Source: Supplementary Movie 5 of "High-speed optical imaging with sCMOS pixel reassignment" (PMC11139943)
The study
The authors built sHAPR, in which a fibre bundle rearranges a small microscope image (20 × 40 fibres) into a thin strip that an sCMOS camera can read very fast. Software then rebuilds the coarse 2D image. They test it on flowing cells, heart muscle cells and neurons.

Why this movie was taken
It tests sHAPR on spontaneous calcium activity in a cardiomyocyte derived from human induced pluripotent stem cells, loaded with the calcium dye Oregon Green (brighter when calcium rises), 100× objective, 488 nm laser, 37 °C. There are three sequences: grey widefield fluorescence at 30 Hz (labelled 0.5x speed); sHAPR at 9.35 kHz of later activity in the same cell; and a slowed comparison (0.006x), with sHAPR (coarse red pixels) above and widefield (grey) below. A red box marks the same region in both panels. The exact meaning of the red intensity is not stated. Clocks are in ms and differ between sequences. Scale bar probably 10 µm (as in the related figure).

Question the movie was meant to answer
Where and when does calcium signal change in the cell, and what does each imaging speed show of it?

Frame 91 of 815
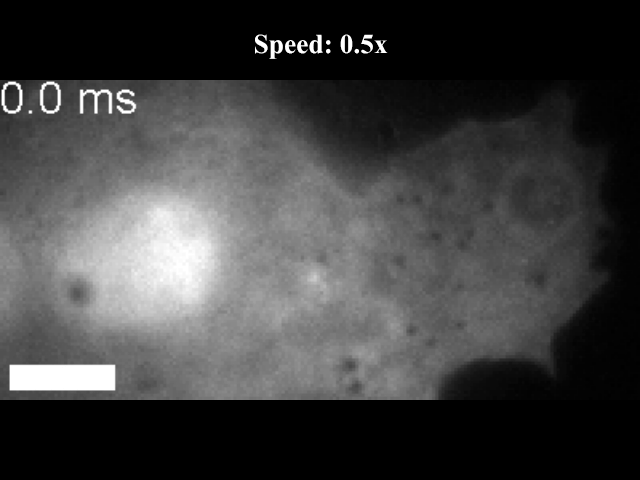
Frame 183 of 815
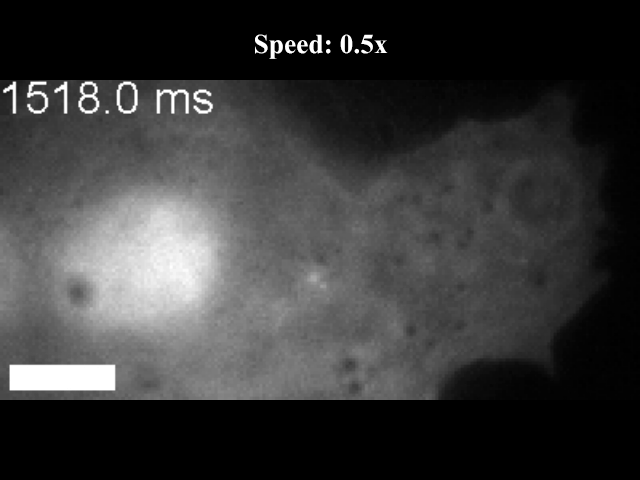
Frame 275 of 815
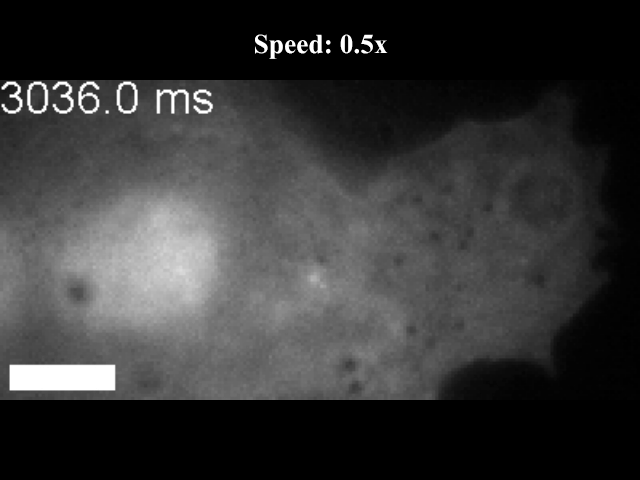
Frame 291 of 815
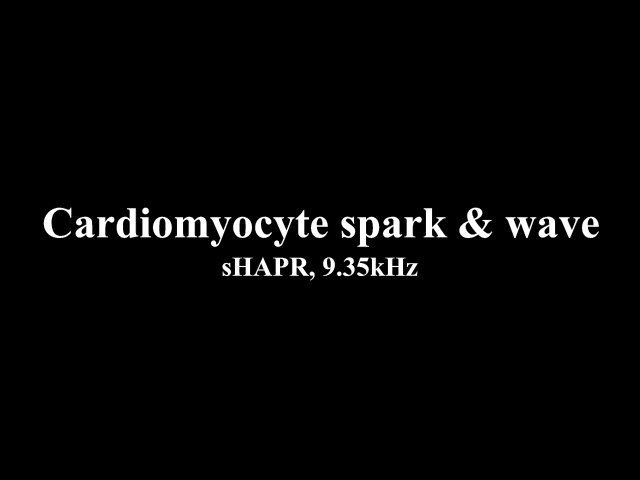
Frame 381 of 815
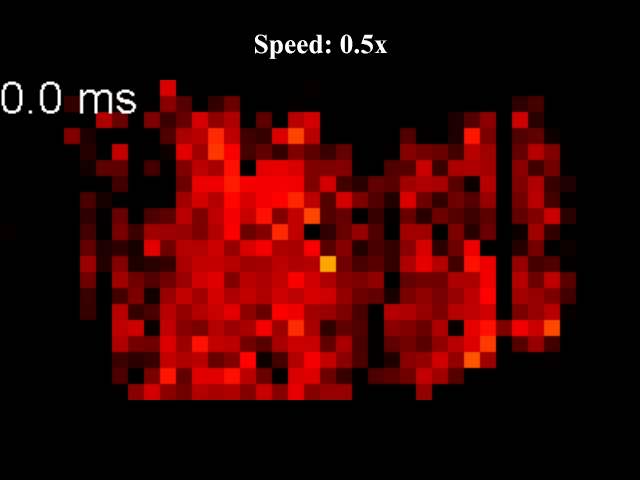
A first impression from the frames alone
Two local calcium oscillators may fire alternately, and a wave forms when they coincide. Seen: the noted onsets put the lobe at 495, 1353, 1947 and 2706 ms, and the concave-edge zone at 1683, 2244, 2739 and about 3201 ms. From 1353 ms the sites alternate, with gaps of about 330, 264, 297 and 462 ms. They then fire only 33 ms apart, and that is the one fully recorded widefield event that becomes a large wave. Edge-zone intervals are about 561, 495 and 462 ms, so they appear to shorten. Established: ryanodine-receptor sites recover over hundreds of milliseconds as stores refill, and nearby sources sum. Inference: two semi-independent store clocks drift until they coincide, so relative phase may decide between local release and wave. There are few events, the edge-zone sites are only roughly the same place, and 33 ms sampling limits timing.

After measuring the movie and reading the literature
Two heart-cell calcium sites do not take turns
In one cultured human heart cell two spots release calcium repeatedly, but they do not strictly alternate; of two near-simultaneous firings only one became a wave, and one later wave clearly started from a single spot.

Heart cells release stored calcium in local bursts, and sometimes a burst grows into a wave. The first reader proposed that two places in this cell, the upper lobe and the concave edge, take turns, and that a wave follows when they fire together. The decisive tests, wave probability against lag in long recordings and forced lags, cannot be run here: there is one cell and there are two coincidences.

The bursts are real. Traces of all 100 widefield time points show lobe onsets near 502, 1363, 1923 and 2719 ms and edge onsets near 1657, 2200, 2733-2767 and 3250 ms. Quiet windows gave zero active area with the measure that put 56% of the visible cell in the large wave.

One event was missed. At 1914 ms the edge lights up as its own blob, separate from the lobe. Its half-rise was within 8 ms of the lobe's in 18 of 18 placements of the measuring circles, whereas in the wave the edge lagged by 42-51 ms. Lobe glare is unlikely, since a larger lobe burst raised the edge only 5%, against 14% here. This breaks the alternation and removes the shortening of edge intervals. Only 1 of 2 coincidences became a wave, and the tighter one failed, covering less of the cell than both lobe-only bursts at all five thresholds.

In the later high-speed sequence, 1 of 2 large events clearly started from the lobe alone: half-rises ran lobe 2350, neck 2387, notch tip 2495 and edge 2585 ms. The other, near 399 ms, is ambiguous, since the edge rose slightly before the neck. The display threshold could hide weak edge activity. Thus, in this cell, coincidence was not enough once and apparently not needed once.

Chance also suffices: random edge phase gives a close pair 41% of the time. A further source fires at the left margin, and some edge origins move by several micrometres or touch the image border, so a single edge clock is doubtful.

The better account, inferred, is semi-independent repetitive sites, with recovery and release size deciding spread. The left cytoplasm was still elevated or decaying during early lobe bursts and the cell was quiet before the wave. Against it, burst size follows interval only loosely (n=3), and the 399 ms event followed a burst by 300 ms.

The paper reports repetitive sites and sparks leading to waves and captions this movie as sparks coalescing; I found no inter-site timing. Repetitive sites in such cells are known, as is load-dependent nucleation in theory. Nothing new is established; dual ignition may have enlarged one wave.

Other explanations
(1) Reader's gate, coincidence alone decides: about 4%. For: the widefield wave has two fronts that ignite within 1-2 frames and meet. Against: failed tighter coincidence (1 of 2), single-origin wave at 2329 ms, chance 0.41.
(2) Coincidence helps only when stores have recovered: about 8%. For: the failed coincidence followed a lobe event by only 560 ms and had the smallest lobe rise (26%). Against: the 2329 ms wave needed no edge event. Not separable with 2 coincidences.
(3) Electrical or other common trigger of lobe, edge and left margin at 2702-2767 ms: about 10%. For: three places within about 2 frames. Against: the rest of the cell fills by fronts over about 200 ms. No voltage record.
(4) Some edge events enter from above the field: plausible for 2739 and 3201-3234 ms; could hold together with the best explanation.
(5) Artefact of overlay, motion, glare or 8-bit scaling: under 5% for the main onsets; overlay masked, quiet windows zero. The sHAPR display threshold may hide weak edge events, so 'edge dark' means below display, and in the 2329 ms wave the edge point itself only reached 46.

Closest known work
Nearest: PMC3567046 (opened): hiPSC-CM sparks are stochastic with repetitive firing at the same sites. Same: cell type and repetitive sites. Differs: not associated there with waves, no inter-site timing. 
PMC3656860 (opened): model in which release is nucleated stochastically at a subset of sites, with store load setting timing and number of sites. Same: single-site nucleation, load dependence. Differs: model, no two-site lag test.
PMC8706945 (opened): macrosparks as wave origins under overload; earlier models need several adjacent units together. Differs: micrometre neighbours, not sites about 12 um apart.
PMC6062622 (opened): aligned recovery synchronises release between myocytes. Differs: between cells.
PMC4288706 (opened): IP3-receptor puff-to-wave model with slow recovery. Differs: receptor and cell type.
Left as new: nothing established; only the untested possibility in novel_case.

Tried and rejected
My own first reading that both large sHAPR events start from the lobe alone: withdrawn for the 399 ms event after measuring the front along the path. Lobe glare as cause of the 1921 ms edge rise: rejected. Shortening edge intervals: rejected. Lobe interval predicting event size: loose, n=3. Left-margin source driving the edge: half-rises close at 2204/2200, 2702/2733-2767 and 3168/3250 ms, but 1775/1657 ms is in the other order and 1061 ms has no edge partner; not pursued. sHAPR at 66-100 ms (lobe spark plus left-upper spot, no wave): the spot near (200,60) is outside the edge zone, so not counted. Movie 4: sites too far apart to be decisive. Not possible here: wave probability against lag with shuffled onsets (only 2 coincidences), store content, uncaging.

